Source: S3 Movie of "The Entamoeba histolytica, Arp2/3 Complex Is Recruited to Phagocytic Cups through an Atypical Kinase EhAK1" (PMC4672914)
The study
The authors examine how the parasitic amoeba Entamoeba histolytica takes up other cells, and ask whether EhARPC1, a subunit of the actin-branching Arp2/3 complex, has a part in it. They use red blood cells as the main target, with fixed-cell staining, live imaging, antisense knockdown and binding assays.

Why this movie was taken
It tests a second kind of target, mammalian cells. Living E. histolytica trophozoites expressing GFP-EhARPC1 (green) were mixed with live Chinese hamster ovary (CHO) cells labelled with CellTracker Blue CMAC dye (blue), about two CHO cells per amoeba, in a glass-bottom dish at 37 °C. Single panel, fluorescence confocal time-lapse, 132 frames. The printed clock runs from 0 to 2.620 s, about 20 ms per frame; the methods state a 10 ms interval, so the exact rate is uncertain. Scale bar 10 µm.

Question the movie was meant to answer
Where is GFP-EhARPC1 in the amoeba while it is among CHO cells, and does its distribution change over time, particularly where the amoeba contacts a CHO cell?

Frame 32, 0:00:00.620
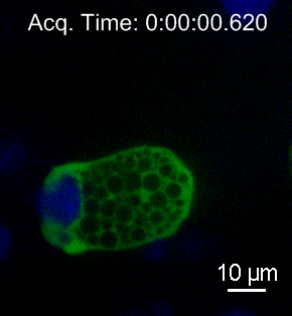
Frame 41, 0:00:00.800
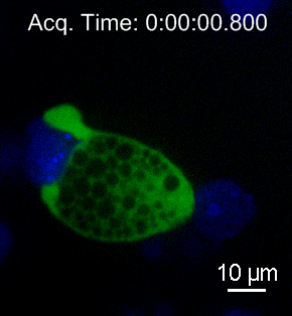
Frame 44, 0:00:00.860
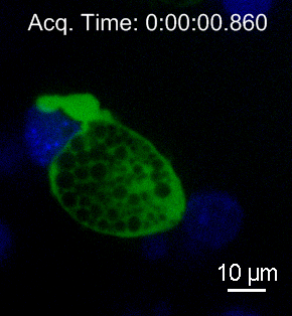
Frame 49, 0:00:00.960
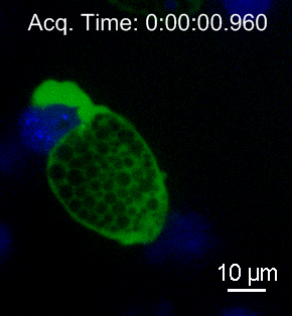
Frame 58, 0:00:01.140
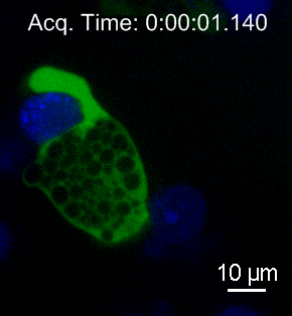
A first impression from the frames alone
Aborted near-enclosure, retained grip and a second, successful cup on the same target. Seen: a thin veil nearly surrounds the CHO cell at frame 29. The cup then reopens, and the lower arm is lost by frame 44. The target stays attached to the upper cap and contact face while the amoeba turns. A lower arm regrows from frame 65 and a ring surrounds the cell by frame 90. Inference: adhesion outlasts failed wrapping, so cup failure is reversible and the amoeba can retry without releasing its prey. Tilting of the cup out of the plane could exaggerate both loss and regrowth.

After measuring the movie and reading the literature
Amoeba's feeding cup seems to reopen, then closes
In one event, seen in a single optical slice, a parasitic amoeba almost surrounds an animal cell, appears to open up again without letting go, and later swallows it, but rolling of the amoeba through the slice could account for much of the apparent opening.

The decisive test, imaging the whole cup in three dimensions, cannot be run on this movie, so a true failed attempt and retry remains unproven. The evidence is one encounter of one, in one plane, with no repeat in the two other movies opened.

What is seen matches the first reader. An Entamoeba trophozoite spreads two rims over a CHO cell, which meet as a faint veil at frames 28-30. Green covers 0.22 of the target's perimeter at frame 2, 0.86 at frame 29 and 0.39 at frame 38. The lower arm is gone by about frame 44 while a cap and contact face keep hold. The contact axis turns about 65 degrees. A bulge returns at frames 63-65, a clear arm by about 72-76, and a thick ring closes at 89-91. The target is plainly inside at frames 113-118.

Whether the first cup really retracted is close to even. In favour, the veil is sharp-edged and fades from 42 to 12 before the target's section changes. Against, target area and puncta then change and a second CHO cell appears in one frame. The amoeba's vacuole pattern also changes faster than in quiet stretches, matching at 0.67-0.82 per step at frames 26-33 against mostly 0.85-0.91 at frames 47-58. Chance is 0.38-0.58, so the slice is not wholly replaced, but rolling cannot be told from internal flow. Later tilts are large. In the red-cell movie, green suggests a cup shutting and reopening while DIC shows the red cell in the neck. I put partial retraction, exaggerated by tilt, at 50% and tilt alone at 45%.

"Adhesion outlasts wrapping" goes too far: a cap stays on the prey, so adhesion is not separated from active cup, and no lectin test exists here. The target may be compound. A dim lobe resembles a body later seen outside, but the link is untraced.

The paper describes recruitment until closure. Its Fig 4B skips 0.340 to 0.740 s, omitting the near-enclosure, though later panels show the open cup and new arm without comment. S2 and S3 Figs are fixed cells.

The nearest opened paper reports Dictyostelium cups that retract, stall and re-extend on the same yeast. What remains new is at most one example in another amoeba with a mammalian target. Fast volumes of many encounters would decide it.

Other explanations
1. Rolling or tilt only: one persistent cup cut at different levels. About 45%. For: target section and puncta change at 33-38 and a second CHO cell appears in one frame; vacuole matching drops during the veil; large tilts occur later (target area 482 at frame 95 to 2667 at 115); S2 shows apparent closure with the red cell in the neck. Against: the veil fades before the target section changes, its edge is sharp, and vacuole matching stays above chance.
2. Stage shift, refocus, splice or clipping as sole cause: under 5%. Shifts are at frames 9-10 and 62-63. Static debris shows no step, but it is blurred, so a small refocus is not excluded.
3. Target swapped between attempts: under 5%. The bright body is tracked through small moves apart from the stage shifts.
4. Compound target, a bright cell with a dimmer adherent body: compatible with readings above. Lobe area 700-1290, blue 45-50 at frames 74-87; an outside body of area 774-1212, blue 50-56 at frames 118-124. The link is not traced, and the lobe could be a separate cell.

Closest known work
PMC3022777 (opened by keyword), Dictyostelium with budded yeast, is nearest. A cup extends past the neck, retracts to it, stalls for minutes, then extends again and completes uptake of the same particle; a released particle is also attacked again. Same: reversible cup, prey held, later success. Differs: species, hourglass prey, stalling at a neck, actin and PIP3 markers. Left as new: only a possible single example in E. histolytica with a mammalian cell.
PMC8585483 (opened by keyword), macrophages with soft beads: about 14% partial-eating attempts and 24% popping. Same: incomplete uptake. Differs: sudden release or sudden completion.
PMC5524646 (opened by keyword), E. histolytica trogocytosis kinase: no cup reopening in the passages returned.
PMC3038552 (abstract only): adherence, killing and engulfment as sequential steps in E. histolytica.
PMC4672914 (source, opened) shows several of the frames without comment.

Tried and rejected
- Stage shift as cause: rejected, frames 9-10 and 62-63 only.
- Out-of-focus haze as the veil: not supported, edge width 3-4 px.
- Fixed threshold artefact: rise and fall at 30 and 50 grey levels; at 80 the near-enclosure is weak (0.44-0.50).
- Positive control: the coverage measure gives 1.0 at frames 91-92 and 0.94 at 116, target plainly inside.
- Block matching of vacuoles, run to test tilt: dips during the veil, against my reading, but above chance. It cannot separate tilt from internal flow. Similar or lower values occur at frames 77-79 (0.65-0.73) and 117-118.
- Two-frame matching at frames 29-31 is 0.62, and 0.60-0.61 over three frames, against 0.67-0.69 for three-frame gaps in quieter stretches.
- Lobe segmentation failed at frames 68, 88 and 89; not used.

